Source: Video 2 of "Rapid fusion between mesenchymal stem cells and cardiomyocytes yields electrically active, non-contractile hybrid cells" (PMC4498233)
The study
The authors co-culture human bone marrow-derived mesenchymal stem cells (hMSCs) with neonatal rat ventricular myocytes (NRVMs, beating heart muscle cells) and examine how the two cell types interact directly, including calcium activity and contraction.

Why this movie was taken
It follows individual live cells in a freshly seeded, low-density co-culture, without drug treatment. hMSCs were transduced with the calcium indicator gCaMP3 (green, brighter when calcium rises) and NRVMs with mCherry (red); the grey image is DIC. hMSCs were added to NRVMs plated 5 days earlier; imaging was set up about 4 h after the addition, at sites where hMSCs lay close to NRVMs. One merged panel, one image every 2.5 min, so single beats or calcium flashes are only sampled sparsely. The printed clock runs from 00:00 to 04:20 (hours:minutes, judging from the frame count and interval). A scale bar is drawn; its length is not stated for the video.

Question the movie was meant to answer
What happens over several hours to the shape, the green and red labels and the calcium signal of hMSCs and neighbouring NRVMs?

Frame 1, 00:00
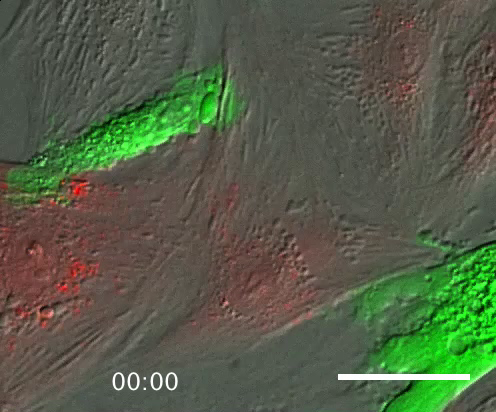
This co-culture pairs two cell types that handle calcium differently. NRVMs contract when an action potential opens L-type channels and triggers calcium release from the sarcoplasmic reticulum. hMSCs do not beat, and typically show slower, store-driven calcium oscillations. In other co-cultures the two types couple through gap junctions, exchange material through nanotubes or vesicles, and occasionally fuse. The movie asks which kinds of contact and exchange develop here, with gCaMP3 marking hMSCs and mCherry marking NRVMs.

About four hours after seeding, the hMSCs have attached but are probably still spreading. One is elongated, and its end overlaps an mCherry-positive myocyte rich in bright puncta, probably mCherry collected in lysosomes. The larger hMSC has a thick, granular body and extends a thin lamella along the edge of a second myocyte, where a small gCaMP3-positive process or fragment lies at the myocyte's tapered tip. The NRVMs are flat and well spread after five days, with fibrous texture and rows of granules, perhaps mitochondria between myofibrils. Unlabelled neighbours could be untransduced myocytes or cardiac fibroblasts.

The labels still mark separate cells; their overlap at the contact could simply be one cell lying over another. gCaMP3 brightness also depends on indicator amount and cell thickness, so one frame cannot establish calcium level.

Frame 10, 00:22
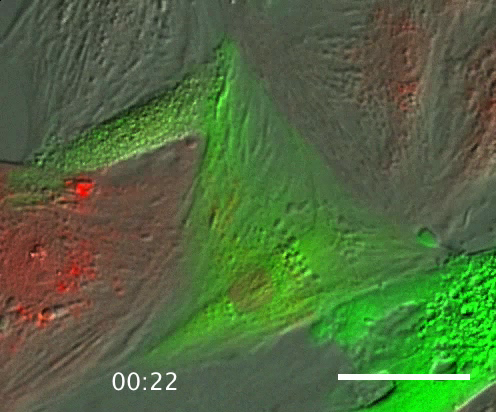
The elongated hMSC has opened its cytoplasm to the central mCherry-positive myocyte, most likely by cell fusion, and protein crosses both ways. Its surface blebs through 00:17 and then smooths. By 00:20 gCaMP3 extends faintly into the adjoining myocyte arm, and by 00:22 it fills the myocyte to its tapered corners but largely spares the nucleus, while the hMSC loses about half its signal. Over the same five minutes diffuse mCherry, absent from the hMSC until 00:17, appears along its whole length. Both proteins are far too large for gap junctions, and vesicle transfer would probably be slower and patchier; diffusion through a widening pore fits this speed. An overlying lamella would not explain the match to the myocyte's outline, the nuclear exclusion or the return of mCherry. A calcium rise may add brightness, since the myocyte's texture also shifts slightly at 00:22, as if a beat was caught.

The puncta-rich myocyte at the hMSC's other end stays free of diffuse gCaMP3, so that overlap, emphasised earlier, was not the site of exchange. The larger hMSC only advances its lamella, with no clear sign of transfer.

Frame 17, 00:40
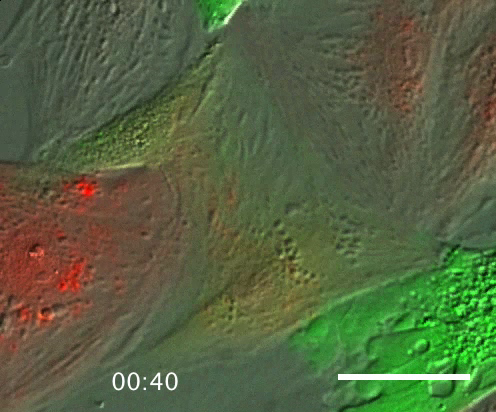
The fused cell's myocyte part appears to cycle calcium. After fading by 00:25, gCaMP3 there brightens at 00:30, is back near baseline at 00:32, brightens again at 00:35, is intermediate at 00:37 and low by 00:40. The unfused large hMSC does not follow this pattern, arguing against a lighting change, and indicator loss alone would not reverse. Two peaks separated by one dim sample make sparse snapshots of beat-linked transients likely, though slower oscillations are not excluded; part of the 00:22 brightness was therefore probably calcium, not only indicator arriving.

Diffuse mCherry stays in the former hMSC and rises a little further near the junction, as expected for cytoplasm that keeps mixing through the opening. The notch between the two bodies fills while the puncta-rich myocyte's corner becomes rounded, so the bridge is broadening, probably by membrane and cortex remodelling.

The large hMSC blebs at its margin, then spreads along the fused cell, while another gCaMP3-positive hMSC process arrives at the fused cell's upper tip. Neither shows clear transfer.

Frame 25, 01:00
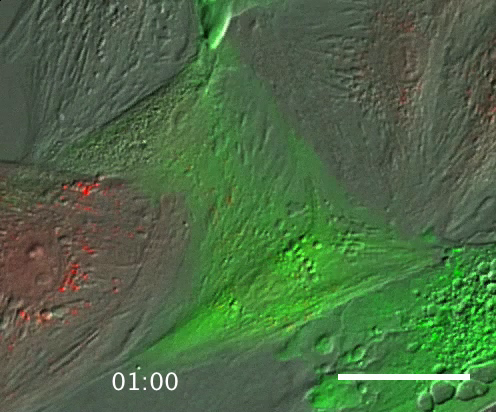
The myocyte part of the fused cell has undergone another calcium rise. It looks dim from 00:42 to 00:57, then brightens throughout within one sampling interval, with its outline nearly unchanged. The 00:55 sample is less certain: gCaMP3 brightness drops across the field there, but least in the fused cell, so a modest rise may be hidden. At 01:00 the granular former hMSC body does not brighten with the myocyte part. Between peaks the two parts look about equally bright, so the hMSC side probably holds enough indicator and calcium release is concentrated where the myocyte's sarcoplasmic reticulum lies, although thickness could mislead. Neighbouring cells keep steady signal at 01:00, which argues against a lighting change; the large hMSC only continues a slow fade. Fresh indicator from a second fusion is possible, since the upper hMSC process now touches the fused cell's tip, but the brightest region lies far from it; reversal would favour calcium.

The large hMSC's margin keeps blebbing. One big bleb swells at its leading tip by 00:52 and is gone by 00:55, consistent with weak cortical attachment during spreading.

Diffuse mCherry drops in all cells at 00:45 as puncta sharpen, a refocus; both parts of the fused cell still carry more than unlabelled neighbours, so the return flow into the hMSC stands.

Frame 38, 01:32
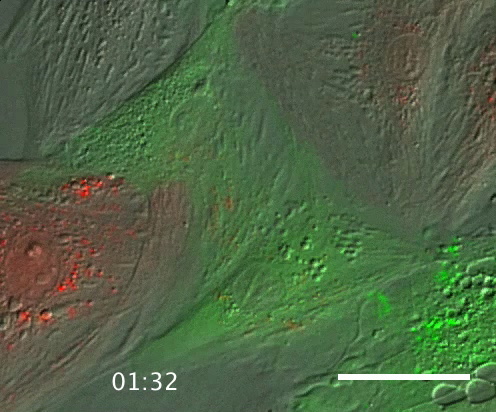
The fused cell keeps cycling calcium and may have taken in more gCaMP3-bearing cytoplasm. Its myocyte part dims by 01:02, partly brightens at 01:10, flares at 01:22 and 01:25, is lower at 01:27, flares at 01:30 and falls by 01:32. These reversals support calcium as the main cause of the 01:00 brightening, though sparse sampling still cannot separate beats from slower oscillations. At 01:22 the myocyte's nucleus stands out as a dim oval, and a second oval beside the granular former hMSC body is probably the hMSC nucleus, which would make this a binucleate heterokaryon.

Under these peaks the dim-sample signal climbs from 01:07 to 01:27 in both the myocyte part and the granular hMSC body, while their diffuse mCherry falls by about half; other mCherry-positive myocytes show no such loss. The upper hMSC process rounds up by 01:15 and is gone from the tip by 01:20, leaving the tip brighter. Dilution by a second fused hMSC would explain these together; raised resting calcium with simple retraction of the process would not explain the mCherry loss.

The large hMSC stops blebbing and flattens into a smoother, dimmer lamella, consistent with firmer spreading.

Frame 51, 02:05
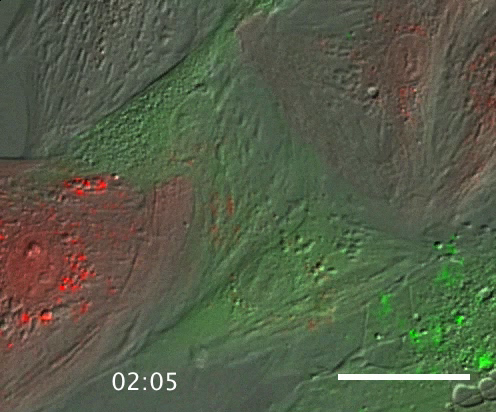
The fused cell has settled into a stable shape and keeps cycling calcium. Its myocyte part flares at 01:35 and 01:37, falls by 01:40, flares at 01:45, is low at 01:47, is bright at 01:50, 01:52 and 01:55, then fades through 01:57 to a dim level from 02:00 to 02:05. These reversals occur without matching changes in the large hMSC. Three bright samples in a row could be one sustained rise or separate beats caught by chance; cell texture hardly shifts from 01:45 to 01:55, so strong shortening did not accompany the samples caught, unless the transmitted-light image missed it. The 01:50 rise also reaches the bridge and upper arm, while the granular hMSC body responds weakly, so calcium may spread through shared cytoplasm but remain strongest on the myocyte side.

Both presumed nuclei remain separate ovals, supporting a heterokaryon without nuclear fusion so far. Most mCherry puncta stay on the myocyte side, though a few lie in the bridge beside the presumed hMSC nucleus, so organelles mix slowly rather than not at all.

The large hMSC's granular body loses its crowded, rounded relief and flattens, consistent with continued spreading. Its gCaMP3 puncta persist, probably as aggregated or vesicle-trapped indicator, while neighbouring myocytes show no clear diffuse gCaMP3.

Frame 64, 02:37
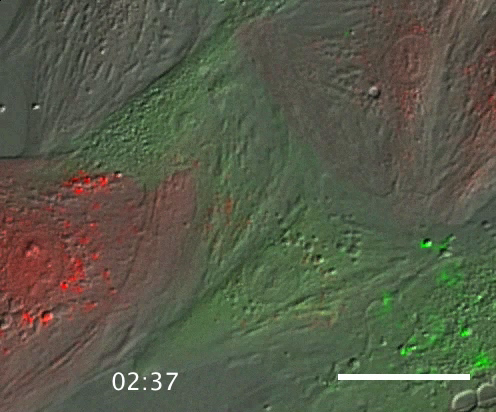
The fused cell has gone through further calcium cycles. gCaMP3 in its myocyte part is slightly raised at 02:07 and 02:10, dips at 02:12, is raised again at 02:15 and 02:17, flares through the bridge and upper arm at 02:20 and is dim by 02:22; a smaller rise at 02:30 is gone at 02:32. The granular former hMSC body responds less each time, though at 02:20 it does brighten a little. The dip at 02:12 makes one slow climb unlikely; successive samples more probably caught different phases of separate events.

A dark crease beside the myocyte nucleus sharpens by 02:20 and then softens. Contractile tension may be folding the surface as calcium activates myofilaments. At 02:20 the puncta-rich myocyte moves more: its perinuclear region, far from the fused cell, shifts toward that cell while its adjoining lobe draws back. Such internal convergence points to this neighbour beating itself rather than merely being pulled, and its tension may add to the crease.

The myocyte nucleus stays distinct, whereas the presumed hMSC nucleus is harder to make out, so its fate is uncertain. mCherry puncta remain largely on the myocyte side. The large hMSC modestly reshapes its lamella and redistributes its gCaMP3 puncta, without clear transfer to neighbours.

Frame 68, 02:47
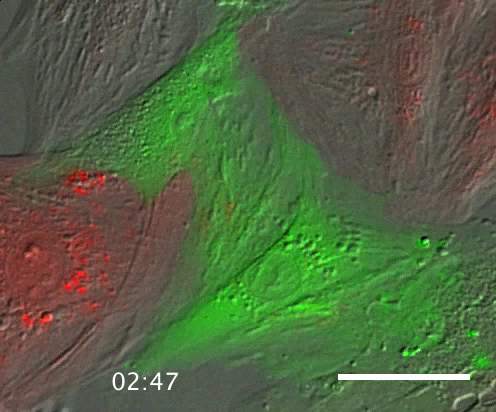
The fused cell completes two more calcium rises, and the second is the broadest recently: gCaMP3 flares moderately at 02:40, falls at 02:42 and 02:45, then brightens strongly at 02:47 through the bridge, upper arm and much of the granular former hMSC body. Calcium release may now recruit more of the shared cytoplasm, or this snapshot caught a stronger peak.

The large hMSC's lamella also brightens diffusely at 02:47, most strongly beside the fused cell and hardly at all in its own granular body. Gap-junction coupling, stretch-triggered calcium entry, overlap with the fused cell, or new fusion could explain a signal graded this way; reversal would argue against indicator delivery alone. Neighbouring mCherry-positive myocytes carry no clear gCaMP3, so their calcium cannot be judged.

The crease beside the myocyte nucleus becomes deep and straight at 02:47, while the bridge shifts toward that nucleus and the puncta-rich myocyte's adjoining corner rounds. This strengthens the case for calcium-linked contraction, though an unlabelled neighbour shifts too, so adjoining cells may be beating and supplying part of the movement. A second dim oval near the bridge is again visible, consistent with a persisting hMSC nucleus.

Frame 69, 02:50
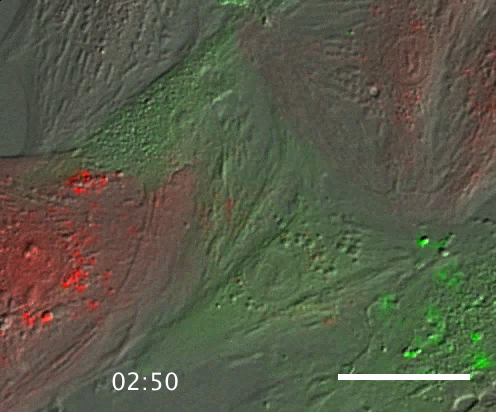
The fused cell has cleared its large calcium rise within one 2.5-minute interval. gCaMP3 falls through the myocyte part, bridge, upper arm and granular former hMSC body, while the outline stays nearly unchanged. Indicator could hardly be lost and regained this fast, so most of the 02:47 flare was calcium. In myocytes, SERCA pumps and sodium-calcium exchange normally remove it, and probably do so here, though sampling cannot show how quickly.

As calcium falls, the crease beside the myocyte nucleus softens and the puncta-rich myocyte's adjoining lobe flattens, closing the notch beside it. This fits relaxation after contraction, with the neighbour moving passively or beating too; changed relief in other myocytes means a focus shift may contribute.

The large hMSC's lamella also dims, weakening the new-fusion explanation for its 02:47 brightening. Its gCaMP3 patches stay bright or become clearer, arguing against a general lighting drop. Coupling or stretch remains possible, but one shared rise and fall does not prove either.

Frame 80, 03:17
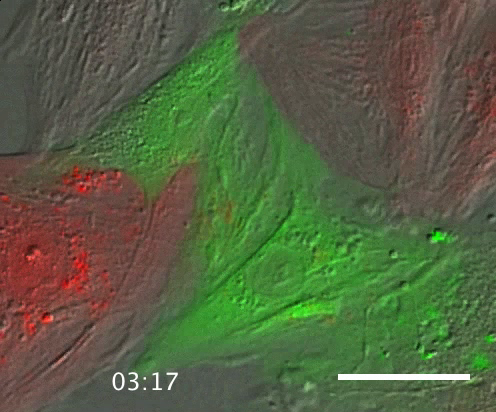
The fused cell keeps cycling calcium, and its rises now involve nearly the whole shared cytoplasm. gCaMP3 is bright at 02:55, 03:00, 03:10 and 03:17, with dim samples between each. Every bright sample includes the bridge and much of the former hMSC body, which earlier responded weakly. Since that body already held indicator between the early peaks, calcium release or excitability spreading into the hMSC side explains this better than mixing of indicator. Two nuclei-like ovals stay dim against the flare, still consistent with a heterokaryon.

The crease beside the myocyte nucleus is sharpest in the bright samples, though it persists faintly between rises, so it is partly a lasting fold. The puncta-rich myocyte moves most: at 02:55, 03:10 and 03:17 its perinuclear region shifts toward the fused cell while its lobe draws back and the notch deepens, several times farther than the fused cell's own perinuclear region. That cell is therefore probably beating nearly in step, and some of the fused cell's deformation may be imposed by it. It stays free of diffuse gCaMP3.

The large hMSC's lamella brightens in each of these samples, repeated coincidence that favours coupling or stretch, without excluding overlap or cytoplasmic continuity with the fused cell.

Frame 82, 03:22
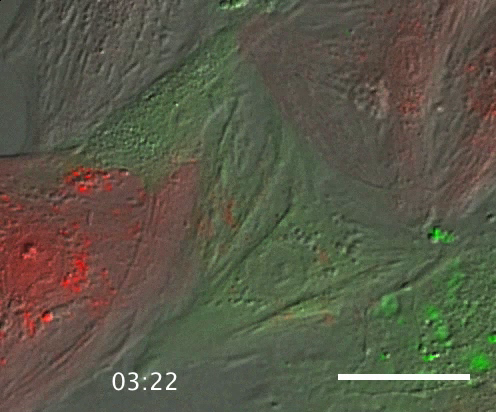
The fused cell has cleared its calcium rise within one sampling interval and stays near baseline. gCaMP3 falls throughout the myocyte part, bridge and upper arm by 03:20 and remains low at 03:22. The granular former hMSC body dims too but keeps slightly more signal, perhaps because it is thicker or holds more indicator. Both nucleus-like ovals keep their relief as the cytoplasmic signal falls, supporting a heterokaryon.

The crease beside the myocyte nucleus thins only gradually, remaining obvious at 03:20 when calcium is already low, whereas the interior of the puncta-rich myocyte has already sprung back by then. Lasting folding or slow recoil must therefore contribute to the crease, so its depth is a poor readout of individual beats.

The large hMSC's lamella dims as well, again fitting coupled or stretch-evoked calcium. The rounded gCaMP3-positive bodies inside its margin stand out more clearly by 03:22 mainly because the lamella around them has darkened; their own signal changes less. They may be blebs or compartments holding indicator that sees little of the cytosolic calcium change.

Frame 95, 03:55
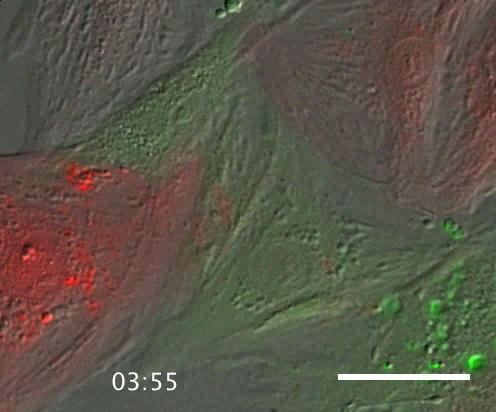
The fused cell has grown quieter but not silent: its only clear calcium rise in this stretch comes at 03:42 and is gone by 03:45. It brightens the myocyte part around a dark nucleus and the bridge, but reaches only about a third of the 03:17 rise there and touches the former hMSC body and the large hMSC's lamella only faintly. Before and after, gCaMP3 stays low. Slower pacing, depleted stores or light stress could explain the lull, but brief beats falling between samples could too, and 03:42 may be the edge of a larger transient. The cell keeps its outline and its diffuse indicator, so its membrane is probably intact; slight dimming may be bleaching or a lower calcium baseline.

The puncta-rich myocyte shifts strongly at 03:42, so it still beats, and it shows no clear gCaMP3 uptake. The crease beside the fused cell's myocyte nucleus is still plain at 03:42 and much softer by 03:55. Loss this gradual fits cortical and myofibril tension slackening better than relaxation after one beat, although a focus change may contribute. The myocyte nucleus remains visible, but the presumed hMSC nucleus is less distinct. The large hMSC retains its rounded gCaMP3 bodies, one becoming a bright sphere, probably a bleb or vacuole.

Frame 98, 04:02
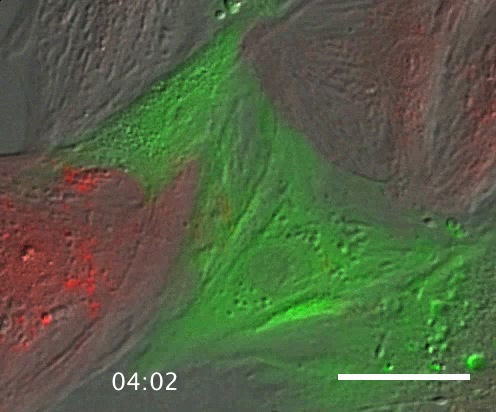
The fused cell can still raise calcium strongly: after the small 03:42 rise and low samples from 03:45 to 04:00, gCaMP3 flares at 04:02 across the myocyte part, bridge and former hMSC body. The lull was therefore not lasting store exhaustion or indicator loss; pacing may have slowed, or sampling missed brief transients. The former hMSC body now brightens nearly as much as the myocyte part, unlike in the first two hours, so calcium now rises on both sides. The myocyte nucleus stays a dim oval, while a dim patch in the bridge may be the hMSC nucleus.

The puncta-rich myocyte is contracted at 04:00, while the fused cell is still dim, and its interior has moved back by 04:02, when the fused cell flares. It therefore beats by itself rather than being pulled, though the transmitted-light and gCaMP3 images may catch slightly different moments. It still takes up no diffuse gCaMP3.

The large hMSC's lamella brightens again and farther from the fused cell than in the 02:47 flare, compatible with coupling, stretch or a cytoplasmic connection. The rounded gCaMP3 body near the fused cell stays in place but loses contrast, because the lamella around it rises to match it.

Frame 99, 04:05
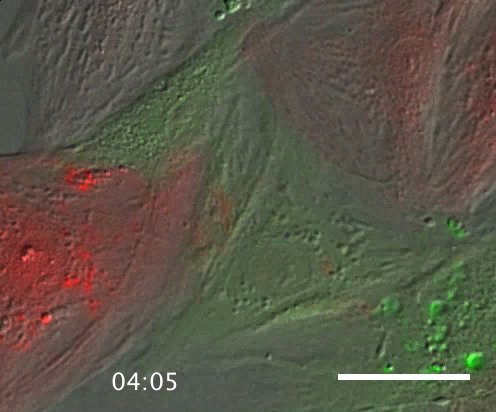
The fused cell has cleared its 04:02 calcium rise within one sampling interval, so removal still works after four hours. gCaMP3 falls together through the myocyte part, bridge and former hMSC body, and the nucleus loses its dim contrast as the surrounding cytoplasm darkens. The band along the myocyte's lower margin, the brightest site at 04:02, remains only faintly brighter and also carries some mCherry, so a thick fold of cytoplasm probably exaggerated the flare there.

As calcium falls, the bridge shifts back slightly, which fits modest relaxation. The puncta-rich myocyte itself hardly moves between the two samples; its notch looks shallower mainly because the gCaMP3 that outlined it has faded. The 04:02 flare therefore came with little movement, either because shortening was weak or because the transmitted-light image missed it.

The large hMSC's lamella dims with the fused cell for another time, while its gCaMP3-rich bodies stay bright. The rounded body near the fused cell regains its contrast in the same place as the lamella darkens, so neither rupture nor regrowth needs to be invoked; its indicator may be shielded from cytosolic calcium or already saturated.

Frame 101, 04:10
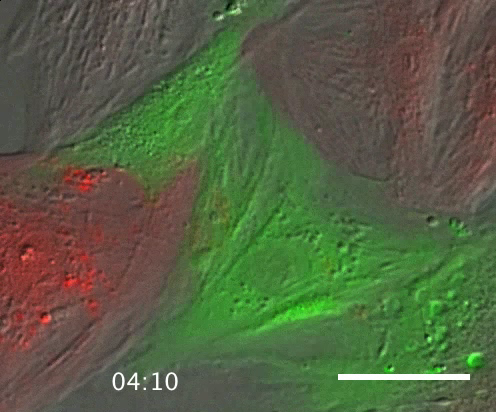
The fused cell fires another calcium rise, about eight minutes after the 04:02 flare, so activity has picked up again after the lull. gCaMP3 stays at baseline through 04:07, then brightens by 04:10 through the myocyte part, bridge and former hMSC body, leaving the myocyte nucleus as a dimmer oval. The response of the former hMSC body remains strong, so calcium still rises on both sides of the shared cytoplasm.

The cell also appears to contract: an oblique crease beside the myocyte nucleus, nearly absent at 04:07, returns with the calcium, and the bridge shifts toward that nucleus while the puncta-rich myocyte's corner rounds and its notch deepens. The 03:22 caution about creases should therefore be softened: a fast contractile component seems to act on top of slow folding. An unlabelled neighbour shifts in the same sample, so surrounding beating cells may help to move the bridge.

The large hMSC's lamella brightens too, again fitting coupling or stretch. The rounded gCaMP3 body near the fused cell stays put and again loses contrast as the lamella around it brightens. Neighbouring mCherry-positive myocytes still show no diffuse gCaMP3.

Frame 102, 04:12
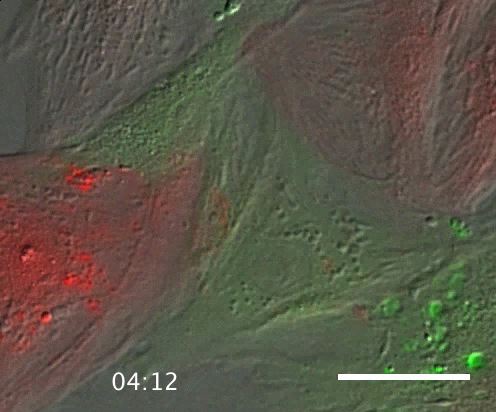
The fused cell has cleared its 04:10 calcium rise and relaxed within one interval. gCaMP3 falls through the myocyte part and bridge, leaving slightly more signal in the granular former hMSC body, probably because it is thicker or holds more indicator. The myocyte nucleus loses its contrast as the surrounding cytoplasm dims.

The oblique crease beside that nucleus vanishes with the calcium, the bridge shifts back, and the puncta-rich myocyte's corner spreads until its notch closes. Crease and calcium came and went together this time, which supports fast contraction and relaxation now that the slower fold has gone. The neighbour's diffuse mCherry is essentially unchanged, giving no sign of thickening or stretch, and it still shows no clear gCaMP3 uptake.

The large hMSC's lamella dims as well, again fitting coupling or stretch. Its rounded gCaMP3 body near the fused cell regains contrast in the same place as its surroundings darken, consistent with a stable compartment whose indicator responds little to cytosolic calcium.

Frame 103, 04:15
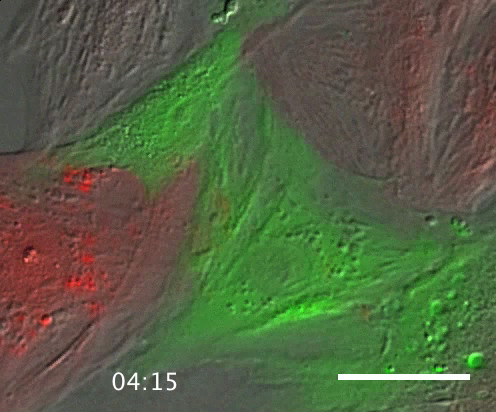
The fused cell raises calcium again, five minutes after the 04:10 rise and with a dim sample between them. Peaks caught at 04:02, 04:10 and 04:15 suggest renewed frequent activity after the lull, probably beating, though sampling cannot give a rate. gCaMP3 brightens through the myocyte part, bridge and former hMSC body, leaving the myocyte nucleus as a faint, dimmer oval. The band along the lower margin is again brightest, which fits a thick fold of cytoplasm.

Contraction accompanies the rise: oblique relief beside the nucleus sharpens and the bridge shifts. The puncta-rich myocyte moves most, its perinuclear region shifting toward the fused cell while its corner rounds and its notch reopens, far more than the fused cell's own perinuclear region. That pattern fits the neighbour beating in step under its own power, and it may drag the bridge. It still shows no diffuse gCaMP3.

The large hMSC's lamella brightens strongly too. Repeated coincidence makes functional linkage more likely, but coupling, stretch and cytoplasmic continuity remain unresolved. Its rounded gCaMP3 body near the fused cell again blends into the brighter lamella without moving.

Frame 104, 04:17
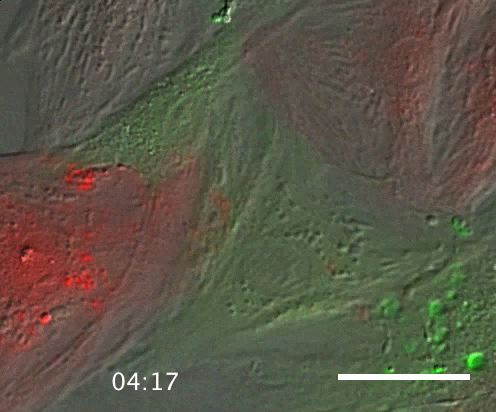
The fused cell has cleared its 04:15 calcium rise and relaxed within one interval, so its release and removal still alternate in the latest samples. gCaMP3 falls through the myocyte part and bridge, with slightly more signal left in the granular former hMSC body. The myocyte nucleus loses its fluorescence contrast but keeps its oval relief, ringed by granules, and the mCherry puncta remain as separate clusters, so organelles are still less mixed than soluble indicator.

As calcium falls, the oblique relief softens, and the puncta-rich myocyte recoils: its perinuclear region moves away from the fused cell and its corner spreads back, closing the notch. Passive pulling by the fused cell should move the adjoining lobe toward that cell and shift the distant interior least, but the interior moves most, so this neighbour is probably contracting and relaxing itself. Its diffuse mCherry changes too little to tell stretch from thickening.

The large hMSC's lamella dims too, leaving its linkage to the fused cell unresolved. Its rounded gCaMP3 body stands out again in the same place as the lamella around it darkens.

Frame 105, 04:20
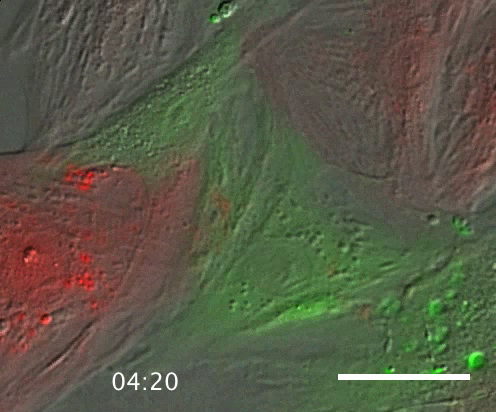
The fused cell ends the movie in another calcium rise, after a dim sample at 04:17, so it still cycles calcium about four hours after its cytoplasms joined. gCaMP3 brightens through the myocyte part and bridge, most strongly in the thick lower-margin band, but only to about a third of the 04:15 rise, and weakly in the former hMSC body. mCherry puncta remain clustered.

Movement is not correspondingly weak: the bridge shifts and the puncta-rich myocyte's interior and lobe are displaced about as far as at 04:15, although its corner looks more pointed without a bright flare outlining the notch. The sample may have caught contraction while gCaMP3 was still rising or already fading; in beating neonatal myocytes gCaMP3 falls within a few tenths of a second (PMC4630588). Neighbours beating while this cell fires weakly would fit too. The puncta-rich myocyte still shows no diffuse gCaMP3.

The large hMSC's lamella brightens modestly, and its rounded gCaMP3 body stays visible because its surroundings brighten less this time, leaving coupling, stretch and continuity unresolved.

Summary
NRVMs cycle calcium to drive contraction, while hMSCs spread and probe their neighbours. At 00:00 the gCaMP3-labelled hMSCs and mCherry-labelled NRVMs are separate. Between 00:17 and 00:22 the elongated hMSC stops blebbing, gCaMP3 fills the adjoining myocyte to its corners, and diffuse mCherry spreads back along the hMSC, most likely through a fusion pore. The junction then broadens into a stable bridge, and two nucleus-like ovals suggest a heterokaryon. mCherry puncta stay mostly on the myocyte side.

From 00:30 gCaMP3 rises and falls repeatedly in the myocyte part, while the granular hMSC body responds weakly. From 02:47 most flares include the shared cytoplasm. Between 03:20 and 04:00 the only clear peak caught is a smaller one at 03:42; strong rises return at 04:02, 04:10 and 04:15, with a weaker one at 04:20. Creases and bridge movement often accompany the later rises, but the puncta-rich myocyte next door moves farther and sometimes out of step, so it probably beats by itself and may impose part of that movement. The large hMSC blebs, then flattens by about 02:05, and its lamella later brightens along with the fused cell.

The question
The movie answers this partly. Rapid two-way exchange (00:17–00:22) and lasting gCaMP3 in the myocyte strongly support fusion of one hMSC–NRVM pair. The return of mCherry into the hMSC came before the 00:45 refocus, so focus does not explain it. The hMSC loses its separate elongated form and becomes part of a broad, stable cell (02:05 onward).

Calcium cycling persists after fusion: the 02:47/02:50 and 04:10/04:12 pairs show reversible rises, and 03:17 shows the hMSC side taking part. How strongly the fused cell shortens by itself is unclear. Nearby mCherry-positive myocytes gain no clear gCaMP3. Sampling every 2.5 minutes cannot give beat rate, and the pore and membranes are not resolved.

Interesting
The former hMSC body joins the calcium flares strongly only after about two and a half hours, although its resting gCaMP3 signal matched the myocyte part's by about 01:00. Spread of calcium-release machinery or excitability is therefore likelier than late arrival of indicator; I am fairly confident of the change, not its cause. Fast ratiometric calcium imaging, with later staining for ryanodine receptors and SERCA, would test this.

A second fusion may occur. Between 01:07 and 01:27 an hMSC process disappears at the upper tip, resting gCaMP3 climbs throughout the fused cell and diffuse mCherry falls by about half. Retraction with a calcium change is the alternative; my confidence is low to moderate. A third label in some hMSCs, and nuclear counts, would settle it.

The large hMSC's lamella brightens with the fused cell from 02:47, most strongly beside it and reaching farther by 04:02. This suggests gap-junction coupling, stretch-evoked entry, or a second cytoplasmic connection; overlap with the fused cell is also possible. I am moderately confident of a linkage. Fast imaging with confocal sections, a gap-junction blocker, a contraction inhibitor, and photobleaching of one side would distinguish these.

Soluble gCaMP3 crosses within minutes, yet most mCherry puncta remain on the myocyte side for hours and only a few enter the bridge. Organelles may be held by cytoskeleton or myofibrils; I am moderately confident, since faint puncta could be missed. Separate mitochondrial and lysosomal markers, with microtubule disruption, would test it.

